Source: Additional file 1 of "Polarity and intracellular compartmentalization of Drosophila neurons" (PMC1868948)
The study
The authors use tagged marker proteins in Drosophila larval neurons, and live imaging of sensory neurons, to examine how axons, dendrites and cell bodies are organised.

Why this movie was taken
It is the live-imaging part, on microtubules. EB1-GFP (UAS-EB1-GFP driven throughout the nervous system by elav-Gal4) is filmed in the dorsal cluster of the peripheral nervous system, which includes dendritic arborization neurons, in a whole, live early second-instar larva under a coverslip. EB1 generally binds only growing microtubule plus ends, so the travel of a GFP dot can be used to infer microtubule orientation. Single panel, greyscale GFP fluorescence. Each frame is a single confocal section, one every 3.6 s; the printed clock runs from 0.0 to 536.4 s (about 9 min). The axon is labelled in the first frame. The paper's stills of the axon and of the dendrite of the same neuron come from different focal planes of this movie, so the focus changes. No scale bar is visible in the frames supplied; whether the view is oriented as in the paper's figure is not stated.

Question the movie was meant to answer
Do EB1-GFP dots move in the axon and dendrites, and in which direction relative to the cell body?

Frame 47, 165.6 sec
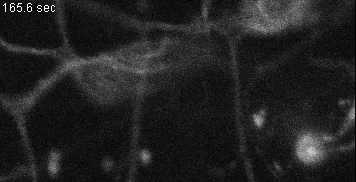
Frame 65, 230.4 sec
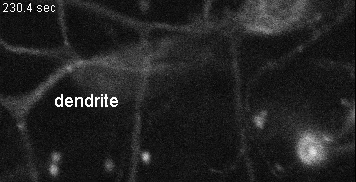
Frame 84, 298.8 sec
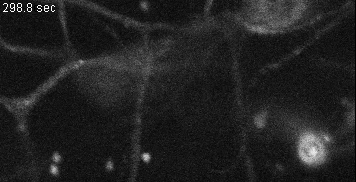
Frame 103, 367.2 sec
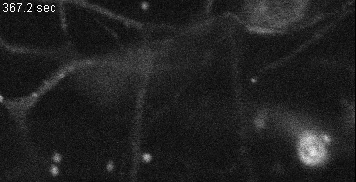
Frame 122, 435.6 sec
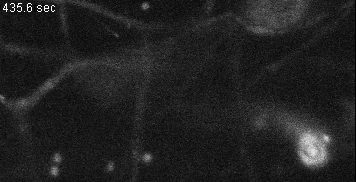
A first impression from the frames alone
An outward-growing tip starts almost exactly where an inward tip has just stopped, then grows the whole shaft. Frames: an inward EB1-GFP dot advances onto the cell body until about frame 77. By frame 81 a dot close to that endpoint lies slightly nearer the dendrite, and it then moves steadily outward at a pace similar to the inward tips, past the base (84-86), along the shaft (90-98) and on to the junction edge. Known: most tips that leave the soma for a dendrite are thought to be excluded or steered away in these neurons. Inference: the near coincidence in place and time could be a new microtubule nucleated at or near the end of the old one, rescue of an outward microtubule already there, or a tip that looped round inside the soma. Each would be a different way of putting a wrong-polarity microtubule into a dendrite. Chance overlap of two tips remains possible.

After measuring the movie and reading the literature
Outward dendrite tip appears beside a passing tip
In one neuron, a microtubule tip growing the unusual way, out into a fly dendrite, first becomes visible just as a normal inward-growing tip goes by, but an inward tip is still seen moving on into the cell body afterwards, so the apparent hand-over is better read as two tips passing.

What cannot be tested here comes first: where the outward tip was born. This is one meeting of two tips, in one dendrite, in one confocal plane, with only an EB1 label and no second movie.

In these sensory neurons most growing microtubule tips in dendrites run toward the cell body. The first reader saw an inward tip end at the dendrite base and an outward one start there, and suggested one gave rise to the other.

The outward tip is real. It is resolved from frame 79 at x about 90, beside an inward tip, and grows down the shaft to near the branch point by frame 112 at 2.2 px per frame, like the inward tips. The kymograph shows a striking V at frames 77-79.

The other half fails. In 5 of 5 frames after the meeting (79-83) an inward tip lies further into the soma, at x = 94, 96, 99, 100 and 104. None of 20 control lines in the same frames matches its signal (10.3 against at most 2.3). Direction and speed are about the same on both sides. The V is a Y: two tips overlap, then part. The inward one fades from about frame 85, where the dendrite leaves focus. Identity through the overlap is inferred.

Some results go against a simple crossing. No track leading to the outward tip was found before frame 77, though inward tips in the same region were detected; it seems to appear in place, by rising from another depth or by starting there. The inward tip is nearly still for one frame at 76-77. And the coincidence is less common than my first estimate of 32%: a stricter test gives 12-20% within one frame and 20-32% within two. That is too likely to support a link from one event, and too uncertain to exclude it. An earlier outward tip also separates from a passing inward tip, but not cleanly.

The source paper marks this very dot in Fig 5 as moving away from the cell body, counts 2 outward of 55 dendritic dots, and states that followed dots never reversed. It does not show or discuss where the dot began. Later work found that 13 of 47 soma-born tips approaching a dendrite entered it and that dendritic polarity matures only by about two days after hatching. An outward tip at this age is therefore expected.

Conclusion: the outward tip is genuine and already in the paper; 'starts where another has stopped' is contradicted in this one event. Its birthplace remains open.

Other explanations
1. New microtubule born at the end of the old one. For: coincidence within about 2 px and 1 frame; chance 12-20%. Against: the old tip did not end. About 3%.
2. New microtubule started at the dendrite mouth with a causal link to the passing tip or its lattice. For: no precursor seen; a near-still frame of the inward tip at f76-77; an unclean earlier case. Against: no marker; augmin nucleation is described as giving the mother's polarity, which is the wrong direction. About 12%. A local start without any link is part of the best explanation.
3. Rescue of an outward microtubule already present. EB1 marks only growing ends, so it would look the same as a new start. Not excluded, and counted within the best explanation.
4. The inward tip looped back and a different tip supplied the later inward track. For: tips overlap in f77-79, so identity through the meeting is inferred, not seen. Against: direction and speed match across the meeting; the paper says no followed dot changed direction. About 10%.
5. Noise, drift or splice. Against: spots of about 6-23 SD, followed over 30 frames. Under 3%.

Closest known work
Nearest: PMC7394546 (eLife 2020, opened, passages): class I da somas with EB1-GFP. Of 666 comets begun in the soma, 47 approached a dendrite and 13 (27.7%) entered; 88.9% of proximal-dendrite comets were retrograde. Same: soma-side outward tips enter dendrites as a minority. Differs: no pairing with inward tips in the passages I read. What is left as new: only the pairing in time and place of one outward start with one inward passage, which is not above chance on one event.
PMC1868948 (source, opened): same dot marked as outward; its start is not described.
PMC3570434 (opened, passages): da neurons, elav-Gal4 EB1-GFP; about 70% minus-end-out in late embryo/early larva, near uniform by 2 days after hatching, so some outward tips in an early second instar are expected.
PMC11128279 (opened, passages): 98.6% retrograde in class IV primary dendrites; augmin nucleates with the mother's polarity.
PMC7067398, PMC11703082 (abstracts only): nucleation sites at dendrite branch points.

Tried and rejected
(a) True stop of the inward tip: an inward tip is seen in f79-83 and its line stays positive to about f84. (b) A lasting pause: looked about 5 px late by eye, fits give 2.2 px or less; a pause of about one frame is not excluded. (c) An in-plane precursor of the outward tip: not above controls, while the same kind of scan scored 13.3 on a visible inward tip; some controls contain real tips, so a faint precursor could be missed. (d) The f27-30 event as replication: two-spot test already positive in f25-29 on bright, out-of-round spots. (e) V shapes at f48-50 and f54-55 in the kymograph: faint incoming lines suggest crossings (by eye). (f) My first chance estimate, 32% within 1 frame: too loose, as it counted weak peaks at f85 and f89 that fall near crossings; replaced by 12-20%.

